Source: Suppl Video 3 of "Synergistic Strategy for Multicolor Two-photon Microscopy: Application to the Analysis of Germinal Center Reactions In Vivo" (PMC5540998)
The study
The authors combine two synchronized femtosecond lasers (850 and 1230 nm), blue to near-infrared fluorophores and a pixel-based spectral unmixing algorithm (SIMI) to image many cell types at once in living mice.

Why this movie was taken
To apply the method to the popliteal lymph node of an anaesthetised mouse, 7-9 days after NP-CGG immunization. Left: raw six-channel data; right: the same recording after SIMI. Given colors: transferred naïve B cells (Hoechst, blue), germinal center B1-8 B cells (Kusabira Orange, yellow), plasma blasts (Blimp1-GFP, green), transferred CD4+ T cells (CMTPX, red), follicular dendritic cells (Atto680, magenta). Vessels (QD655) and autofluorescent macrophages are also imaged; probably grey and cyan on the right, but the available legend is cut off. Raw colors differ. 3D view, 500 x 500 x 40 µm; scale bar 50 µm. Stacks every 15 or 20 s (the text gives both), typically for 30 min; no clock.

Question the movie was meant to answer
Where are the labeled cells and structures, how do they behave over time, and how do the raw and processed views compare?

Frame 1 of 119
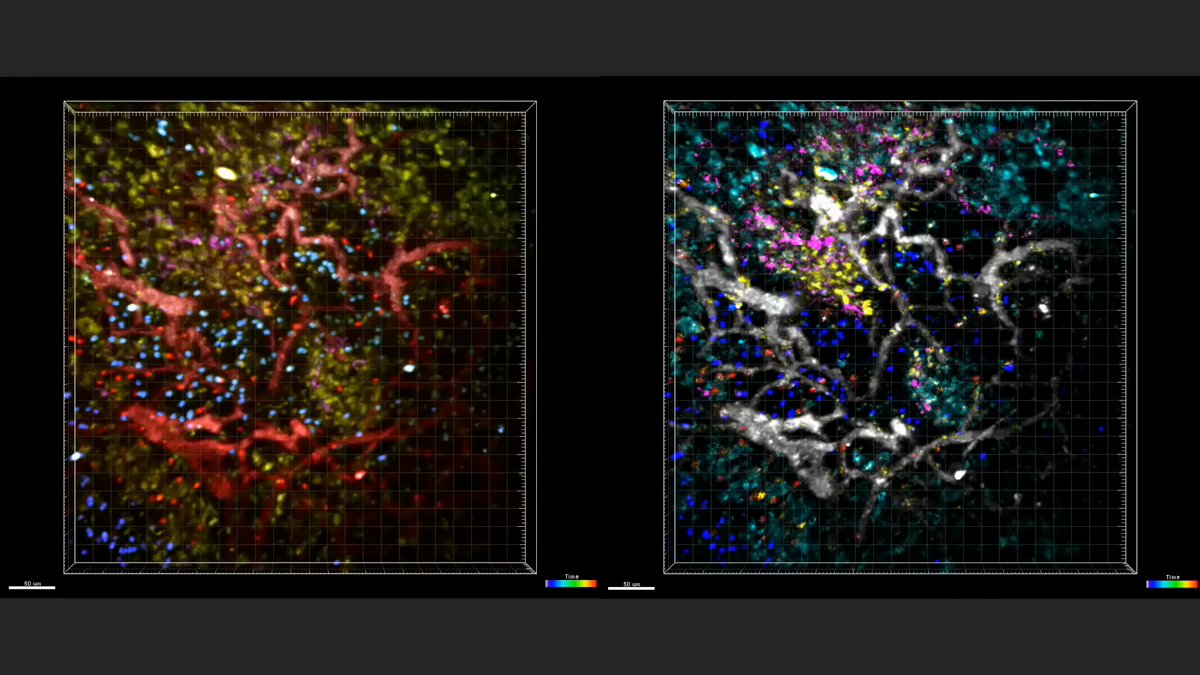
This is a popliteal lymph node 7-9 days after NP-CGG, when germinal centers should be established. B1-8 B cells carry a receptor that can recognise NP. In germinal centers generally, such cells proliferate and mutate in a dark zone, then test their receptors against antigen held by follicular dendritic cells (FDCs) in a light zone, where helper T cells select them. Some exit as Blimp1-expressing plasma blasts. The recording will follow how these populations move, and whether unmixing keeps them distinct.

The response is already organised. Kusabira Orange B1-8 cells pack into a compact cluster against a patch of Atto680-labelled FDCs, with partial intermixing; the FDC-poor side may be dark zone, but one frame cannot establish that. A smaller mixed group lies apart, among probable macrophages. Hoechst-labelled naïve B cells are largely absent from the main cluster and spread through the surrounding tissue between vessel branches, as expected if they remain in follicle outside the germinal center. CMTPX-labelled T cells are sparser, mostly among these naïve cells and near vessels. I cannot confidently identify plasma blasts.

In the raw view, B1-8 cells blend with autofluorescent macrophages, and T cells resemble vessels; SIMI separates them. The raw view also shows a Hoechst-labelled cell over the main FDC clump that is much weaker after unmixing, so some naïve B cells inside the germinal center may be hidden. Motility cannot yet be judged.

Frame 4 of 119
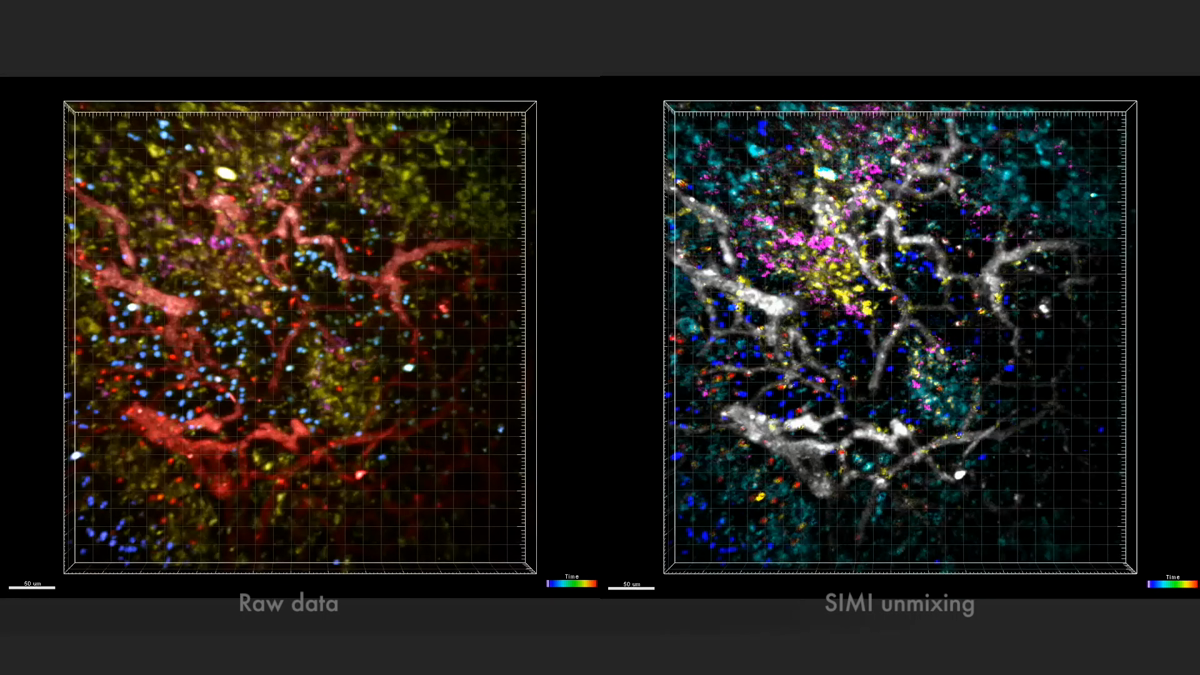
The germinal center keeps its layout over this short interval. B1-8 cells still pack against the FDC patch, with naïve B cells and sparse T cells outside in the surrounding tissue. Nothing changes until the last step, a single stack interval. At the 7.9 µm/min measured for transferred B cells in popliteal follicles (PMC9627044), a cell would move only 2-3 µm in 15-20 s, less than its own diameter, so the lack of clear tracks does not mean these cells are stationary.

In that last step, the dense vessel signal beside the FDC-rich side weakens and breaks up in the unmixed view, leaving B1-8 and FDC signal more exposed, and the FDC patches change shape. Vessels and FDCs cannot remodel that fast. The raw view runs one stack ahead: its cells at frame 1 sit where the unmixed cells sit at frame 4, and in that matching raw stack the vessel is also weak. The dip was therefore in the recorded signal and not created by unmixing, so a small tissue shift or a change in plasma label is more likely.

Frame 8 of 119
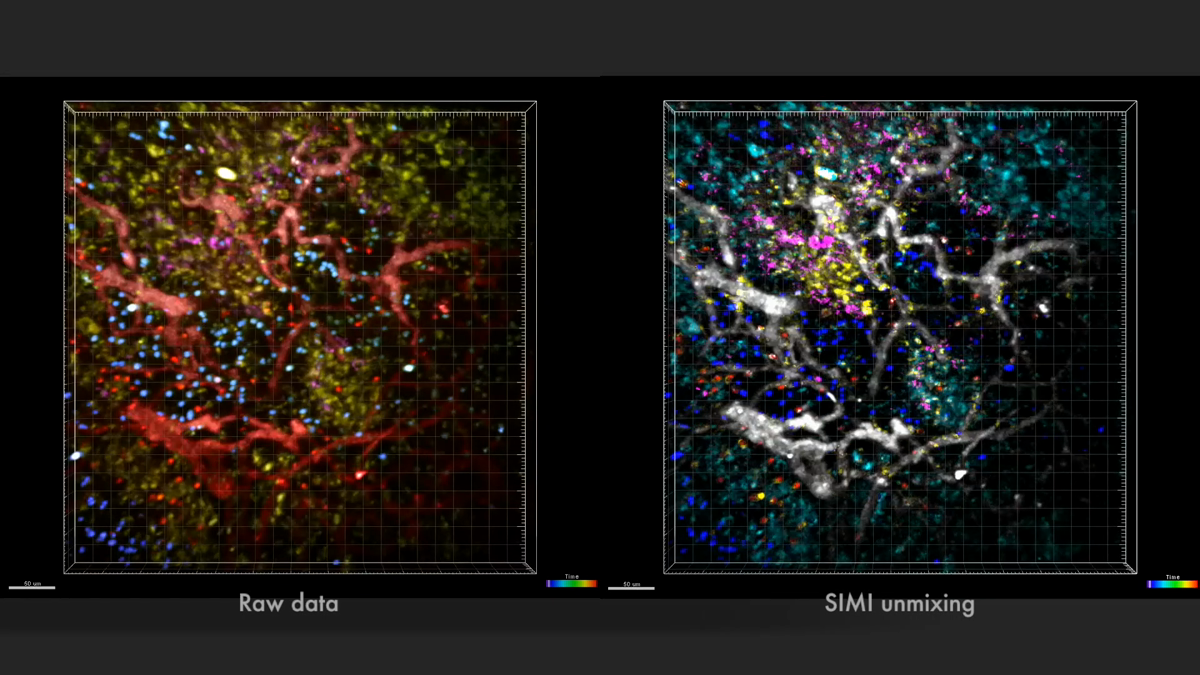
The germinal center stays anchored while its vessel signal fluctuates around it. The display holds still, then changes once partway through and holds again, so this interval contains just one new stack, 15-20 s of tissue time. The dense vessel signal beside the FDC-rich side, which had broken up, is solid again. The matching raw stack, shown one step earlier, shows the same recovery, which favours a brief tissue shift or a change in plasma label over altered pixel assignment, and excludes remodelling.

In the same step, a thin curved branch above the large vessel carries a short bright streak that follows its course, present in the matching raw stack too. Quantum dots circulate in plasma, so this may be a brief change in local perfusion or a labelled object in the lumen, but one stack cannot exclude a focal shift.

B1-8 cells remain packed against the FDC network, whose brightest clumps persist. Most naïve B cells move only about 1 µm, no more than localisation error allows, too little in one stack to call migration.

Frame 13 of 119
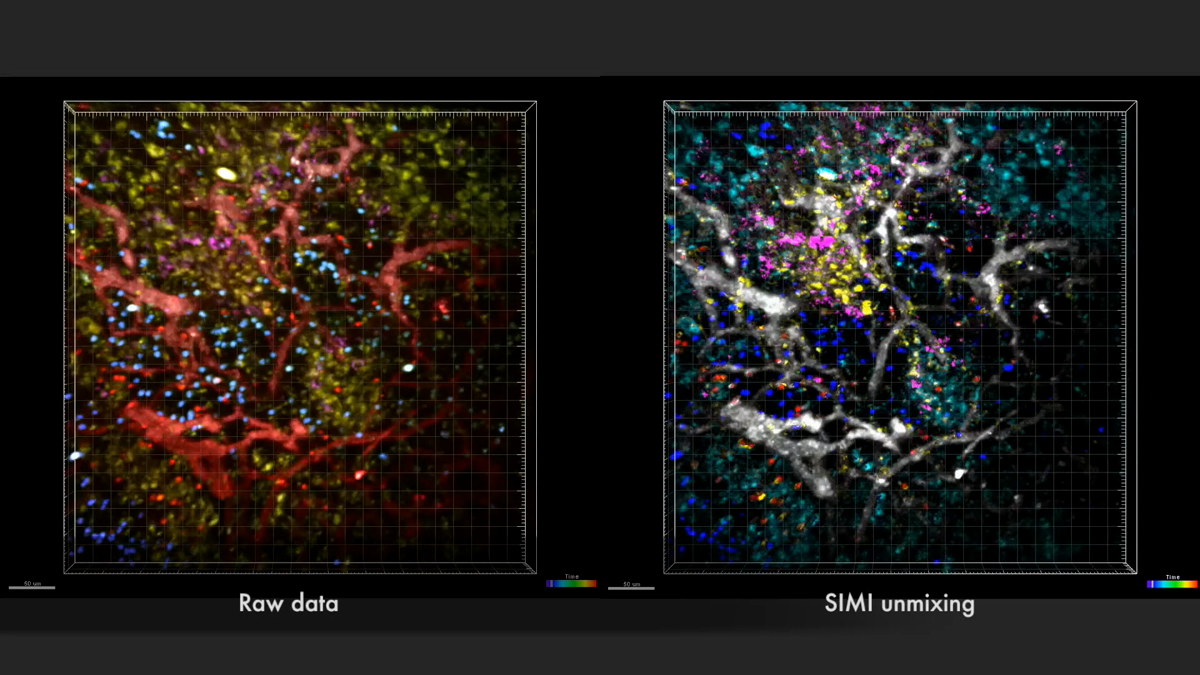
The germinal center holds its arrangement while a T cell crawls beside it. Two new stacks pass, 30-40 s, and a CMTPX T cell next to the capillary along the cluster's edge moves about 12 µm through the gap between that capillary and the B1-8 cells. That is brisk even for lymph node T cells, which average more than 10 µm/min in T zones (PMC4865483). Naïve B cells move only about 1 µm, near the limit of localisation. B1-8 cells stay packed against the brightest FDC clumps, and one large, bright B1-8 signal at the cluster edge does not move.

The bright streak in the thin curved branch is gone, and the branch itself has faded with it. That fits a brief pulse of labelled plasma or a passing object, but also a branch slipping out of the imaged depth.

The dense vessel beside the FDC-rich side weakens slightly. In the last stack, naïve B cells in the corner farthest from the cluster also dim, in both views. A slight depth shift, perhaps from breathing, could explain these changes together; B1-8 signal exposed around the vessel therefore need not mean cells arrived there.

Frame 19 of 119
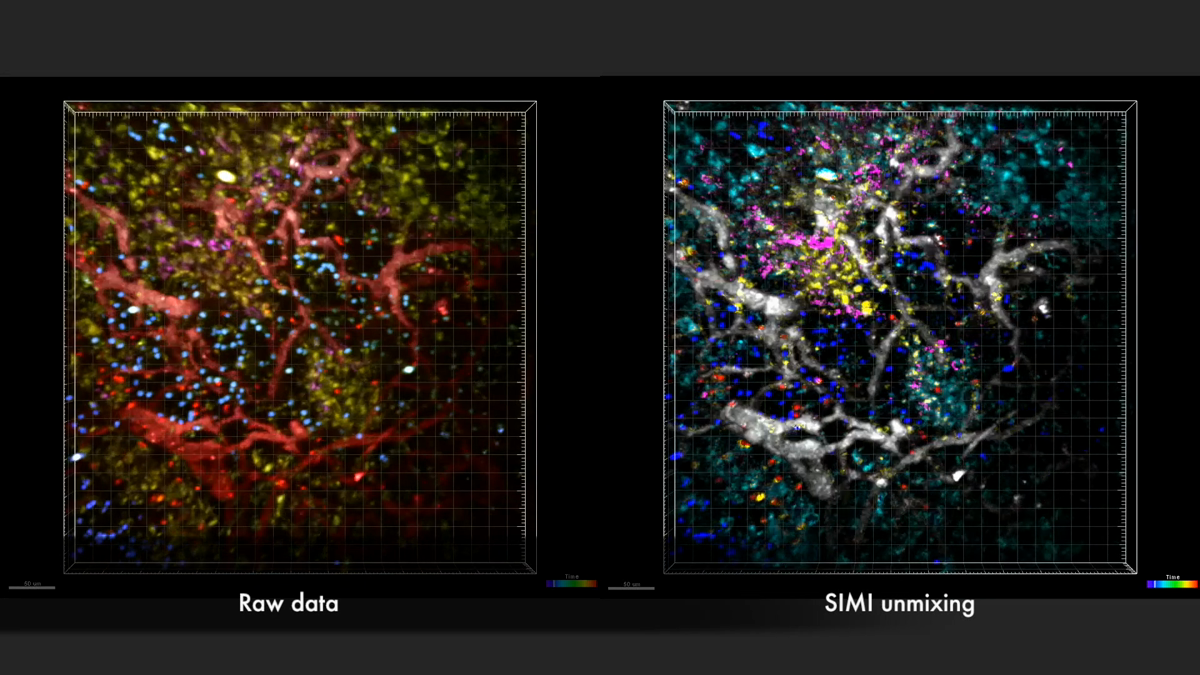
The germinal center keeps its architecture as two more stacks, 30-40 s, pass. B1-8 cells and FDCs stay interlocked, with the brightest FDC clumps in place while smaller FDC signals flicker. FDCs are a fixed stromal scaffold in other work, so the stable clumps fit anchored cells, whereas the flicker more likely reflects shifting depth or pixel assignment than moving processes.

The large B1-8 signal at the cluster edge stays within about 1 µm of its starting place. It has two lobes, which the raw view also shows at the same spot, so two touching cells are likely, though a dividing blast or debris inside a macrophage remains possible.

T cells are the visibly moving population. The one beside the cluster-edge capillary advances another 6-7 µm, and one above the large vessel moves about 8 µm. Naïve B cells stay grouped between the branches outside the cluster and move little more than 1 µm. B1-8 signal now speckles the dense vessel more heavily as the vessel signal thins, which in this projection does not show cells entering the vessel.

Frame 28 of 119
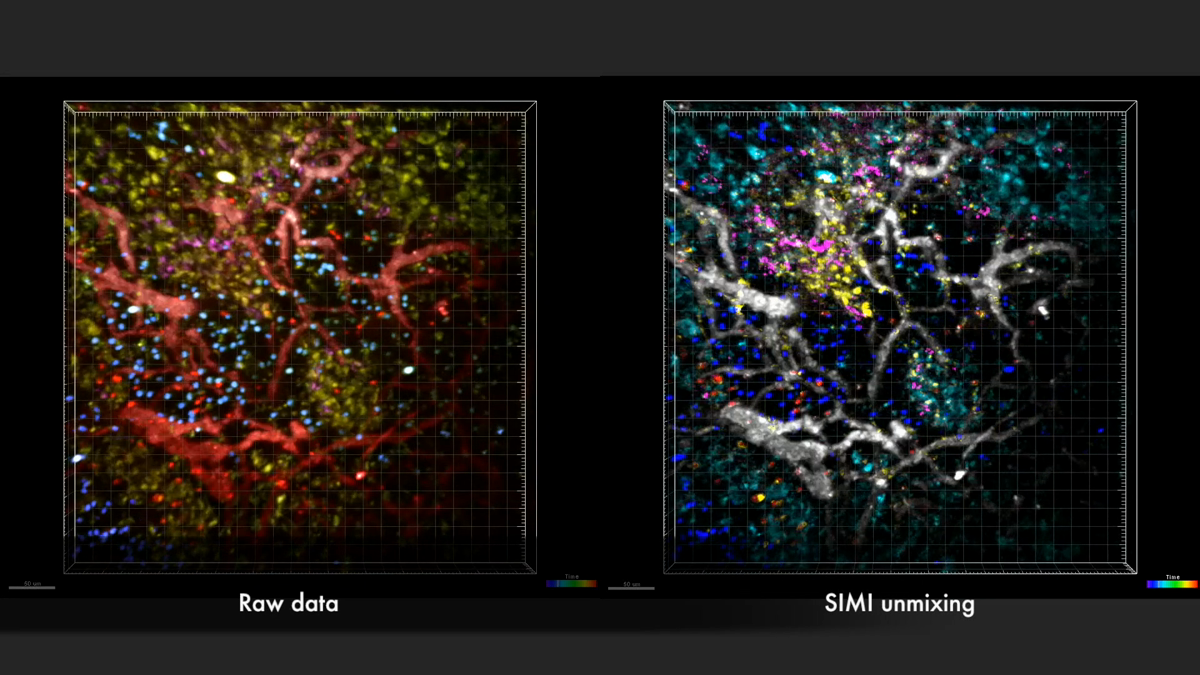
T cells and naïve B cells now separate by how far they move. Three new stacks pass, 45-60 s, long enough for a B cell at the speed cited earlier to crawl 6-8 µm. Naïve B cells outside the cluster shift by a median of only about 1 µm, nine in ten by less than 4 µm, once a roughly 1 µm slide of the whole field is removed. A T cell near the large vessel crawls about 11 µm in the same time, while the one beside the cluster-edge capillary pauses. The naïve cells are therefore slow here, not merely hard to follow. B1-8 cells stay packed, and the large signal at the cluster edge has not moved.

The FDC band shrinks to a compact clump with a changed outline. FDC retraction is implausible this fast; FDC signal falls in the matching raw stacks too, but about half as much, so a small depth shift probably contributes and unmixing exaggerates it. Meanwhile the dense vessel weakens further, the cluster-edge branch strengthens and then thins, and a faint cross-branch among the naïve cells becomes more continuous, in both views.

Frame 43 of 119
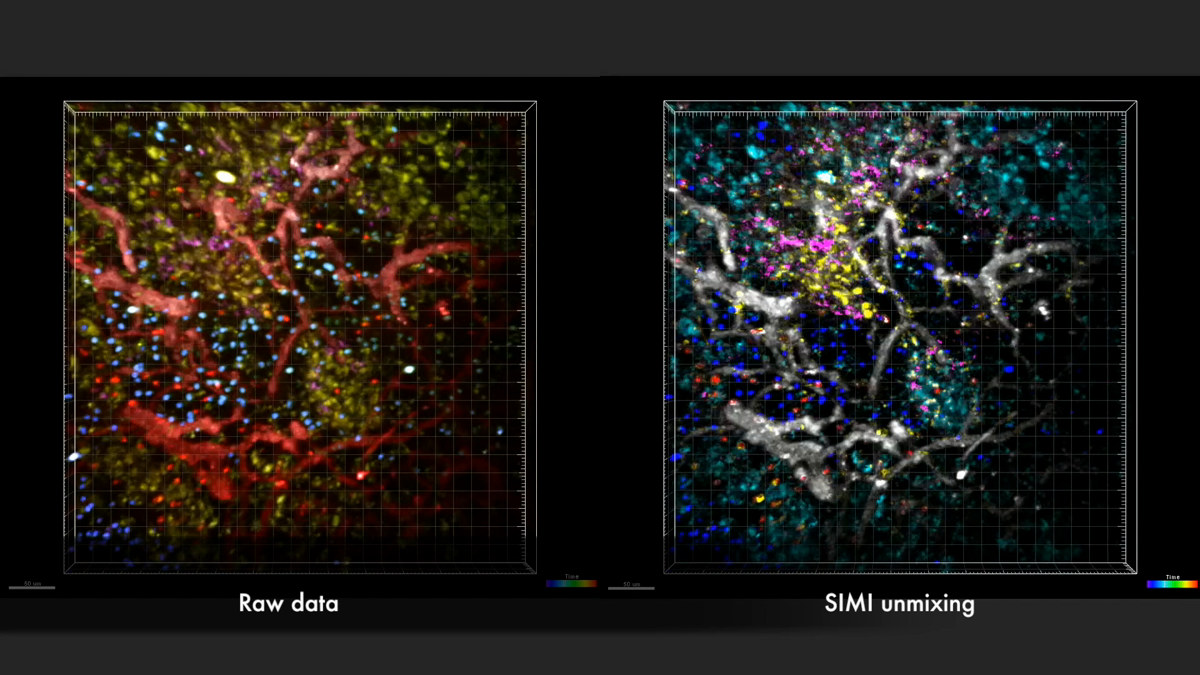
T cells keep crawling through the follicle while naïve B cells barely move. Five stacks pass, 75-100 s, time for a B cell at the speed cited earlier to crawl 10-13 µm. Naïve B cells shift by a median of about 1.5 µm and few exceed 4 µm, so they jostle in place between the branches and remain largely outside the B1-8 cluster. One T cell crosses the upper branch of the large vessel in projection, covering about 20 µm at roughly 12-16 µm/min. That shows the tissue still supports fast migration, so general arrest from poor tissue condition is unlikely. Slow naïve cells could be constrained by their surroundings or affected by labelling; the movie cannot tell.

The outline of the B1-8 cluster holds, and the large signal at its edge stays in place. The FDC band fluctuates around its persistent central clump, so its earlier shrinkage was reversible and was not network retraction.

The dense vessel fills, then thins again as the branch along the cluster's edge becomes more continuous, and the large vessel farther away opens around a gap. Both views show these changes, favouring a shift in tissue depth over vessel remodelling.

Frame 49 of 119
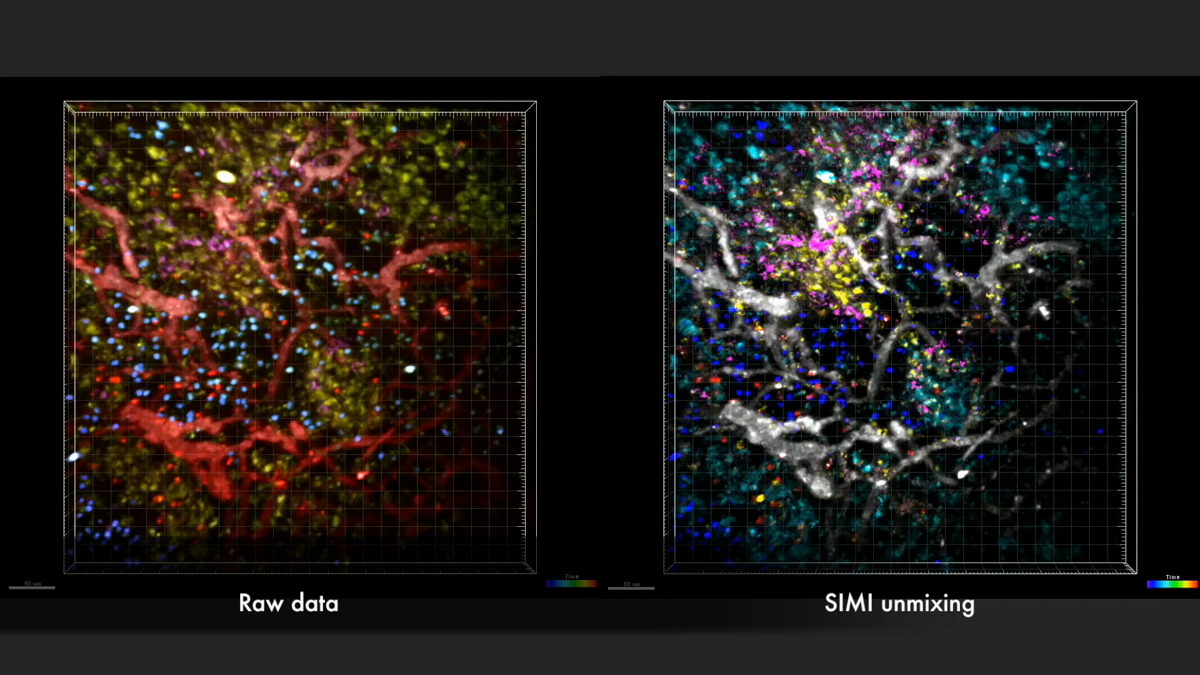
The germinal center stays in place through two more stacks, 30-40 s, while the B1-8 cells remain packed against the persistent FDC clump. The large two-lobed B1-8 signal at the cluster edge has still not left its spot, which makes a freely crawling cell less likely. The T cell that left the edge capillary lingers near the cluster rim, beside a naïve B cell in projection; two other T cells each crawl about 7 µm. Naïve B cells keep to the spaces between branches and move about 1 µm.

In the last step, FDC signal rises by about a quarter almost everywhere at once, around the cluster, beside the smaller B1-8 group and among distant macrophages. FDCs are anchored and cannot spread so widely in one stack. The matching raw stack, shown one step earlier, rises by a similar fraction, so the change lies in the recorded signal and not mainly in pixel assignment; a shift in imaged depth is a likely cause. Some scattered signal could be FDC label taken up by macrophages.

The branch along the cluster's edge brightens and thickens while the arch of the curved vessel beyond it dims, in both views, again fitting uneven depth shift or altered plasma label.

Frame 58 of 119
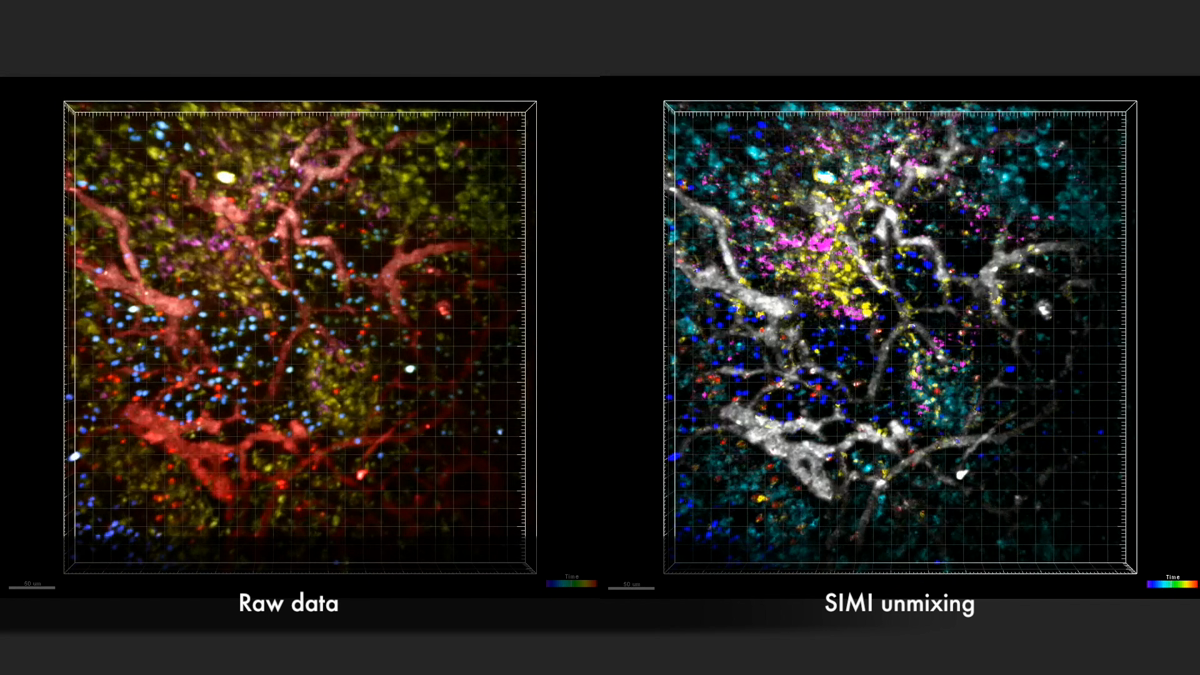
T cells travel along the edge of the germinal center while the germinal center holds its shape. Three new stacks pass, 45-60 s. The T cell near the cluster rim crawls about 16 µm along it, past the large B1-8 signal and toward the naïve B cells, and another among the naïve cells covers about 17 µm. Naïve B cells move about 1 µm and remain mainly outside the cluster. The rim T cell stays outside the packed B1-8 cells, so this is passage, not visible help.

B1-8 cells remain packed between FDC-rich patches. FDC signal at the end of the cluster opposite the main band fills into a compact clump across these stacks. In this projection FDCs flank the B1-8 cells, so no clean dark zone boundary can be drawn. The more distant FDC signal partly recedes, while the total stays raised.

The large B1-8 signal at the cluster edge again stays put. The dense vessel beside the FDCs fades and reveals more B1-8 signal, while a looping branch beyond the cluster, thin branches among the naïve cells and the gap in the large vessel become clearer. Both views show the loop and the gap, so a depth shift remains likelier than altered blood flow.

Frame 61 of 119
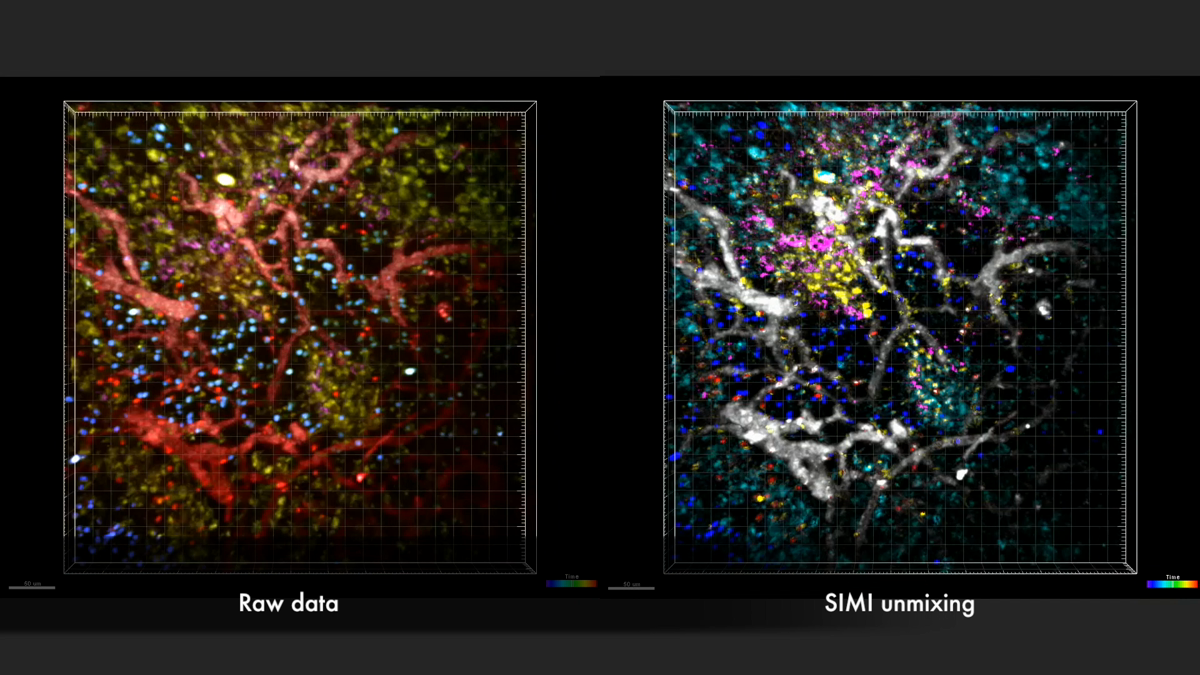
T cells keep moving while the germinal center itself shows no clear change: only the last step brings a new stack, 15-20 s, too short for a B cell to crawl even one cell length. The T cell leaving the cluster rim advances about 7 µm into the naïve B cells, and another T cell nearer the large vessel about 9 µm, whereas naïve B cells move about 1 µm and keep their neighbours between the branches. B1-8 cells stay packed against the main FDC clump, and the large B1-8 signal at the cluster edge remains where it was.

The dense vessel beside the FDCs fills in again in both views, covering some of the B1-8 signal it had exposed, while the gap in the large vessel becomes less open. Recovery in a single stack again favours a depth shift, although a brief perfusion change remains possible.

The FDC clump at the opposite end of the cluster shrinks, in the matching raw stack as well. Its size is not stable enough to define zones, so the zoning remains unresolved.

